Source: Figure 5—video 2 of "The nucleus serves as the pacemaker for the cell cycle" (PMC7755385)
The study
The authors film cycling Xenopus laevis egg extract, a cell-free cytoplasm, in thin layers. They add sperm, purified centrosomes, DNA or nothing, and ask where in the extract mitosis starts.

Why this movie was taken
It is the combined condition, extract supplemented with centrosomes purified from HeLa cells plus λ-bacteriophage DNA (5 µg/ml), for comparison with extracts given only one of these. One well of a 96-well plate is shown, holding 3 µl of extract (layer about 200 µm thick) under mineral oil, imaged by epifluorescence with a 5x objective; images were stitched. Red: SiR-tubulin, brighter when bound to microtubules (high in interphase, low in mitosis). Green: NLS-mCherry, which accumulates in nuclei in interphase and disperses when the nuclear envelope breaks down. Colours are taken from the paper's figures. The printed clock runs from 2 to 748 min, about 2 min per distinct frame. No scale bar.

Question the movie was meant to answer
With both centrosomes and phage DNA present, how is the extract organised over successive cycles, and where and when does each mitosis begin?

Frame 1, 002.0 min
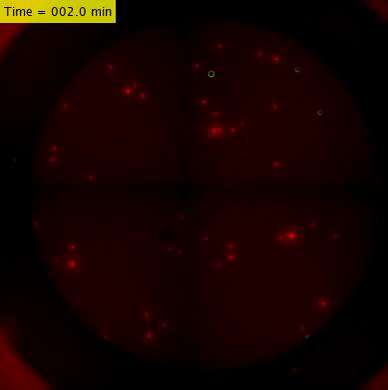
This well holds undiluted frog egg cytoplasm with no cell boundaries, in which cyclin B is made, activates Cdk1, and is then destroyed by APC/C, so the extract alternates between interphase and mitosis by itself. Cdk1 activation is self-reinforcing (through Cdc25 and Wee1), so a region that enters mitosis early can trigger its neighbours and send out a wave. The added HeLa centrosomes can nucleate microtubule asters. In egg extract, phage DNA is known to be packaged into chromatin and enclosed in import-competent nuclei, which concentrate NLS-mCherry until envelope breakdown. The experiment asks which of these structures, if either, sets where mitosis starts.

At 2 min the extract is barely organised. Several dozen small SiR-tubulin foci, single or clustered, lie scattered over a dim, nearly uniform cytoplasm, so microtubules are concentrated at local sites, probably young asters on centrosomes or centrosome clumps, and have not yet filled the space between. No clear nuclei have formed: NLS-mCherry is not visibly concentrated in round bodies, and the few thin rings are more likely bubbles or droplets. Some foci have a paler core, possibly a trace of the reporter. One frame cannot separate early interphase from leftover mitotic state; dim seams between stitched tiles are not biological.

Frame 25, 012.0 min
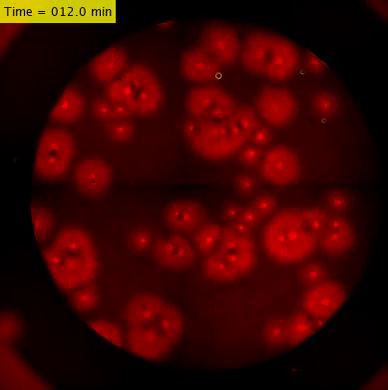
The extract is now in interphase, which settles the ambiguity at 2 min: asters grow out from the foci and begin to fill the cytoplasm. SiR-tubulin halos appear by 6 min, then broaden into discs with a bright centre, a nearly even middle and a soft edge. The radius of one isolated aster grows at roughly 20–30 µm/min, close to the 20 µm/min measured for asters in other egg extract (PMC5207775). Microtubules spreading from a centre alone should thin out steadily with distance, so the even middle suggests that new ones are also nucleated away from it, as that work found. Low Cdk1 activity permits this growth.

Nucleation is staggered. Faint foci that appear at about 4–6 min, many near the middle, are still small at 12 min, while the earliest and clustered foci have the largest asters. Within clusters, neighbours merge, leaving dark gaps between centres; these may be aster–aster boundaries or bodies excluding microtubules. NLS-mCherry is still not concentrated anywhere, so import-competent nuclei are not evident. Wide areas between asters remain dim, and no mitotic loss of microtubules has occurred.

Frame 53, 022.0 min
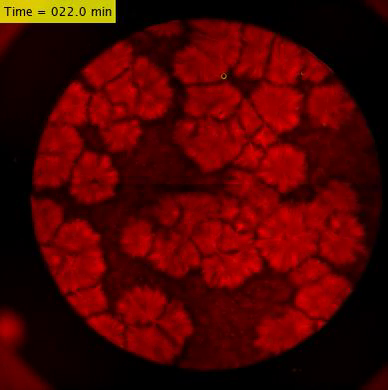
The asters have stopped acting as independent discs and now partition much of the extract into cell-like territories, still in interphase. Where neighbours meet, they do not fuse. Narrow seams with little SiR-tubulin appear between them by 14 min and are sharp by 18 min. In other egg extract work, antiparallel microtubule overlaps recruit PRC1, Kif4A and the chromosomal passenger complex, which limit further interpenetration; that probably happens here. Many dark gaps seen inside clusters at 12 min have become such seams, favouring aster–aster boundaries over excluding bodies.

Late, small asters catch up in open space, but crowded ones stay confined to small polygons. Older asters expand only modestly, and their edges become scalloped and radially streaked, suggesting bundled microtubules, though sharper focus may contribute. The open cytoplasm turns mottled, with a dark rim against the asters, so it may be assembling sparse microtubules of its own that oppose their advance. No nuclear NLS-mCherry accumulation or mitotic microtubule loss is visible.

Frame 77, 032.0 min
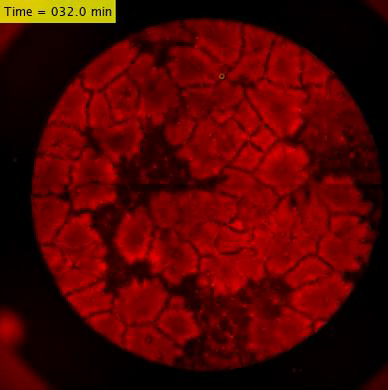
The extract stays in interphase, but its organisation is changing in two ways. Between asters, the hazy open cytoplasm breaks up into SiR-tubulin specks and small clumps from about 24–26 min, with darker voids spreading between them by 32 min. Sparse local microtubule assemblies are probably gathering polymer and emptying their surroundings, perhaps through dynein-driven contraction. Cell-like compartments can form without centrosomes in other egg extracts, but here the clumps remain disordered. Asters advance only slightly into these gaps, while seams between them straighten into an almost continuous polygonal mosaic.

Inside the asters, microtubules have been shifting outward since about 16 min: the centres slowly dim while the outer zones brighten, so the typical aster is almost even by 30 min and a minority are darker in the middle than at the rim. That slow redistribution need not involve Cdk1. At 30–32 min the trend changes, because centres and outer zones now dim together and one aster in the upper left is dimmer overall. Rising Cdk1 activity may be starting to destabilise microtubules. Intact rims and seams mean mitotic entry is not established; a spreading loss would support it. NLS-mCherry still marks no clear nuclei.

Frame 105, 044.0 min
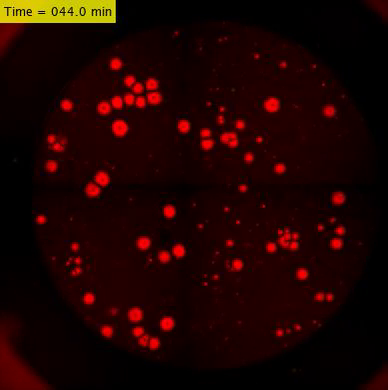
The extract has passed through its first filmed mitosis and re-entered interphase. By 34 min microtubules disappear from the middle of many asters first, leaving rims and seams, so the overall dimming at 30–32 min was probably early mitotic entry. Rising Cdk1 activity, which shortens microtubules, fits this inside-out loss, although the outward shift earlier in interphase had already thinned some centres. Entry starts at several aster centres and in the open cytoplasm rather than in one sweep, and the whole well follows within about 7 min. The left side is mostly cleared by 36 min, while crowded asters right of centre and at parts of the edge persist; by 40 min almost all have gone. Centrosomes or DNA near them could set these early sites, but without visible NLS-mCherry nuclei the movie cannot yet separate them.

Mitotic exit keeps that order. Foci reappear in the upper left at 40 min and grow into compact discs by 44 min, whereas many in the late-clearing centre are still specks. APC/C-driven cyclin B destruction probably lowers Cdk1 and lets the surviving centres regrow asters.

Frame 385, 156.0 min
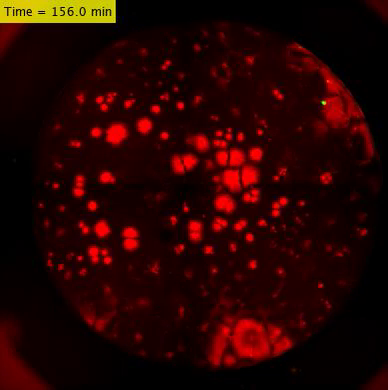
Mitosis, the fourth of the film, now sweeps outward from interior patches, so opposite cell-cycle states coexist. From 144–146 min microtubules are lost from a few such patches; these merge into a broad clearing by 150 min. By 156 min asters are regrowing there, while the lower and upper-right edges keep late-interphase or early-mitotic arrays. The same edges lagged at 116–118 min, so the timing pattern repeats with a period of about 37 min. Entry is now spread over about 15 min instead of 7 in the first cycle. The apparent fronts run at about 100 µm/min, faster than the 60 µm/min of mitotic trigger waves in other extract (PMC11237086). Much of this sweep is therefore probably regions reaching mitosis on their own clocks, with some Cdk1 spread.

NLS-mCherry marks import-competent nuclei, probably around phage DNA. A few faint puncta appear at 66–78 min, fewer than a dozen by 98–116 min, and more from about 134 min; they vanish at each mitosis. Some persist in or beside cleared cytoplasm at 150–154 min, but by 156 min the one obvious punctum left lies in the late upper-right region. The early clearings lie no nearer to puncta than chance would place them, so nuclei are not yet established as the trigger. Asters are more numerous and often paired than at 44 min, suggesting centrosome duplication and separation.

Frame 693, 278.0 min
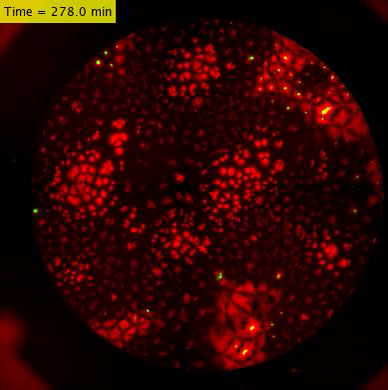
The extract is now paced by several separate mitotic origins. Asters tile nearly the whole well by 252 min, and import-competent nuclei, seen as NLS-mCherry puncta, appear throughout it by 258 min. The first clearings open at 262–264 min; by 268 min microtubules have vanished in about seven rounded patches, which spread and merge by 274 min. By 278 min asters regrow first where those patches began, so a wave of mitotic exit follows entry about 11 min behind. Similar states at 236 and 278 min put the period near 42 min, slightly longer than before.

NLS-mCherry persists in fresh clearings but is mostly gone from the interior by 278 min, so nuclear release lags local microtubule loss, by about 3 min. The early clearings now open close to nuclei: they lie about 65 µm from the nearest punctum, against about 180 µm for a random place, whereas at 146 min they showed no such preference. Nuclei may therefore help start waves, perhaps by concentrating Cdk1 activators. They are not sufficient, because puncta vastly outnumber origins and the late lower and upper-right edges hold bright ones. Aster territories are smaller and roughly twice as numerous as at 142 min, so centrosomes are too widespread to specify the sites; their increase supports repeated duplication in a fixed volume.

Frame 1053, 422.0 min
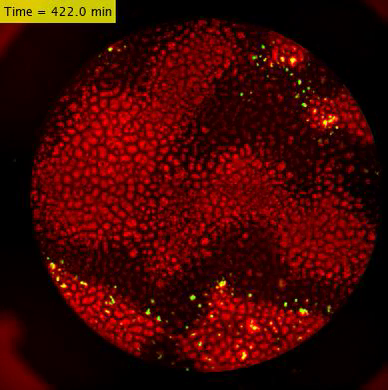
The extract now runs full cycles as waves through a much finer aster mosaic, consistent with continued centrosome duplication. The cycle is slowing: regrowth was nearly complete at 380 min but is still only partial at 422 min, and the interval since the previous mitosis has reached about 50 min.

Nuclei import NLS-mCherry first in the left interior, about 386 min, and mitosis begins there at 396 min in two small clearings, each containing a bright punctum. Further clearings appear around or near puncta at the top, centre and right from 402–406 min, and merge by 412 min, when asters already regrow at the first origin. At 422 min, fresh clearings keep puncta just behind the front while regrown areas have lost them, so nuclear release still trails microtubule loss, by about 5 min.

This link strengthens the case for nuclei as pacemakers: early clearings lie about 30 µm from a punctum, against about 110 µm by chance. Other egg extract work also places wave origins at strongly importing nuclei and proposes that they concentrate cell-cycle regulators (PMC7314552). It is not proof here: most nuclei start no wave, and regions that exited mitosis earliest would import and re-enter earliest anyway. The lower and upper-right edges still lag.

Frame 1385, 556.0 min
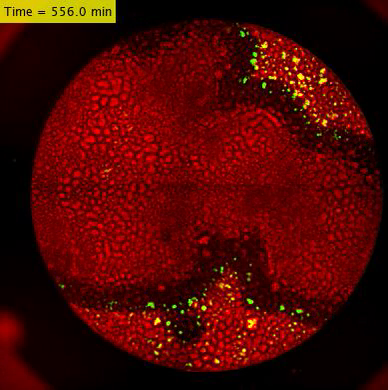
The extract now starts mitosis at distinct nuclear sites, and the waves from them pass through nearly continuous interphase cytoplasm. After a similar mitosis at about 450–490 min, asters fill the well again by 512–514 min and nuclei have imported NLS-mCherry throughout. Microtubules are lost around a punctum at the left (512 min), around bright clusters nearby (516–520 min), at two puncta on the right (524 min), then in the centre (528 min) and at the top (528–534 min). These clearings spread and merge. By 556 min one front closes on the lower edge and another on the upper right, while a new clearing has opened among puncta ahead of the lower front.

This local centring strengthens the pacemaker case beyond 422 min: early regional exit alone would not predict it, and asters are too widespread to specify the sites. Nuclei probably concentrate Cdk1 activators, though most start no wave and the bright upper-right ones still lag.

Asters regrow at the left by 530 min, yet nuclei there remain largely unfilled at 556 min; import now follows regrowth by about 40 min, against 24 min near 230 min. The cycle has lengthened to about 70 min and the fronts have slowed to about 40 µm/min, so slow interphase now gives each wave time to cross the extract.

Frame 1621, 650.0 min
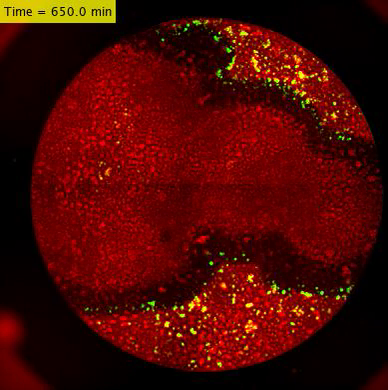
The extract's timing is now taken over by a few dominant pacemakers. Three mitotic origins account for nearly the whole well, against about seven at 268 min. Nuclei hold NLS-mCherry throughout when mitosis opens at 598 min around a bright nuclear cluster at the left, an early site in previous cycles too; at 608 min only that region has lost its microtubules. Clearings then open around nuclear clusters in the centre and at a punctum on the right by 620 min, further supporting nuclei as pacemakers. Repeatedly early sites probably entrain slower regions before these can fire.

The fronts spread at roughly 30 µm/min (scaled from the extract's volume and thickness), about half the speed reported in other extract (PMC11237086) but too fast over millimetres for diffusion alone, as expected for self-reinforcing Cdk1 activation. Where they meet at 634–638 min they merge and stop, because the cytoplasm beyond is already mitotic. Asters regrow about 13 min after local clearing, only 1–2 min later than near 278 min, so mitosis itself has hardly lengthened.

Left nuclei refill first, by 638–650 min, while the lower and upper-right edges lag. The interval from the previous mitosis is about 94 min, of which about 80 min is the microtubule-rich phase, so the slowing lies in interphase.

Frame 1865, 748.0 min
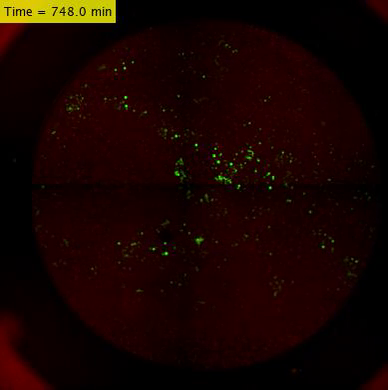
The extract has stopped cycling: its microtubules are lost for good. The last full mitosis reached the lower and upper-right edges at about 660–680 min, and asters regrew elsewhere. From about 682–690 min SiR-tubulin fades again, first at the upper right and around the edges. By 706 min only a central island remains; it shrinks inward and is nearly gone by about 726 min, with no recovery by 748 min.

One true mitosis starts within this failure. From 694–698 min a sharp clearing opens around the left nuclear cluster that led the previous wave, almost a full cycle after it fired there, and spreads into the still-living cytoplasm. Its nuclei lose their NLS-mCherry by about 704 min, and a few microtubule clumps return in its middle at 704–708 min before fading. This again places a mitotic origin at nuclei.

The general loss is different. It closes in on the nucleus-rich centre instead of spreading from it, and nuclei there keep NLS-mCherry for 10 min to more than 30 min, some still at 748 min, so envelope breakdown is not evident. Prolonged mitotic arrest is therefore less likely than energy exhaustion or apoptosis. Caspase activation is known to spread through egg extract at about 30 µm/min (PMC11237086), whereas this loss crosses from edge to centre at 60–80 µm/min, so a decline graded inward from the edge is as plausible. Nothing in the movie reports caspases or ATP.

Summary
Cyclin B–Cdk1 cycles in this undivided cytoplasm build microtubule asters in interphase, dismantle them in mitosis and repeat. SiR-tubulin foci (2 min) grow into asters and then a seam-bounded mosaic (32 min). First mitosis clears it at about 34–40 min, often starting in aster centres. Thirteen mitoses cross the well. They are about 40 min apart until roughly 280 min, then progressively slower, with the last interval about 94 min. The mosaic becomes much finer, consistent with centrosome duplication in a fixed volume.

A few NLS-mCherry nuclei appear from 66 min and more in each interphase, probably around phage DNA; they are widespread by 258 min. Entry changes from near-synchronous (7 min across the well) to slow outward waves (over 60 min), and the apparent front slows from about 100 to 30 µm/min. This fits a shift from regions firing on their own clocks to true trigger waves. Main origins fall from about seven (268 min) to three (by 620 min). Microtubule loss comes first, nuclear release follows 3–5 min later, and regrowth trails as its own wave. After a last partial interphase, microtubules disappear for good by about 726 min, probably because the extract fails; one local mitosis at the left nuclei starts within that failure.

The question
The movie answers how the extract is organised clearly, and what sets mitotic origins largely by association. Centrosome-type asters tile the well (32, 252, 514 min), while nuclei mark far fewer sites. Mitosis begins in interior patches, repeatedly at the left, and ends at the lower and upper-right edges (156, 556 min). Until about 190 min the early clearings lie no closer to nuclei than chance. From about 224 min they do in every mitosis: about 65 µm from the nearest punctum at 264 min and 30 µm at 400 min, against 180 and 110 µm by chance. Asters are too widespread to specify these places, so nuclei are the better pacemaker candidates, as other extract work concluded (PMC7314552). However, most nuclei start no wave, the bright upper-right ones lag, and the first mitosis preceded visible nuclei. In the paper's single-addition movies, the DNA-only extract also starts mitosis in local patches among its nuclei. The centrosome-only extract tiles just as finely, but its late clearings open in or beside a few NLS-mCherry clusters that it also acquires. Both fit nuclear pacemakers, and the latter warns that some nuclei here may not hold phage DNA.

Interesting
1. Slowing lies almost entirely in interphase. The microtubule-rich phase more than triples, from about 24 to 80 min, while clearings stay at 11–14 min. The DNA-only extract slows similarly (about 40 to 78 min), but the centrosome-only extract goes only from about 29 to 42 min, which points to DNA or growing nuclei rather than ageing alone. These are single wells, perhaps from different batches, so confidence is moderate. Vary DNA dose in one extract, and add caffeine, cyclin B or fresh energy mix.

2. Nuclei re-form at the same places. One kymograph site refills with NLS-mCherry in successive cycles (about 230–650 min), generally more brightly, yet the front does not arrive early there. Chromatin probably stays put and grows or clusters, with import alone insufficient to trigger mitosis. Confidence is moderate. Label DNA, block replication, and relate nuclear size to local timing.

3. Terminal loss and mitosis can be told apart side by side. The loss runs from edge (about 690 min) to centre (about 718 min), opposite to mitotic waves, and leaves NLS-mCherry in many nuclei. Meanwhile a clearing around the left pacemaker nuclei (694–708 min) spreads outward and its nuclei empty within minutes. The direction is sure; apoptosis or oxygen or energy depletion could be the cause. Test with a caspase reporter, caspase inhibitor and ATP measurement.

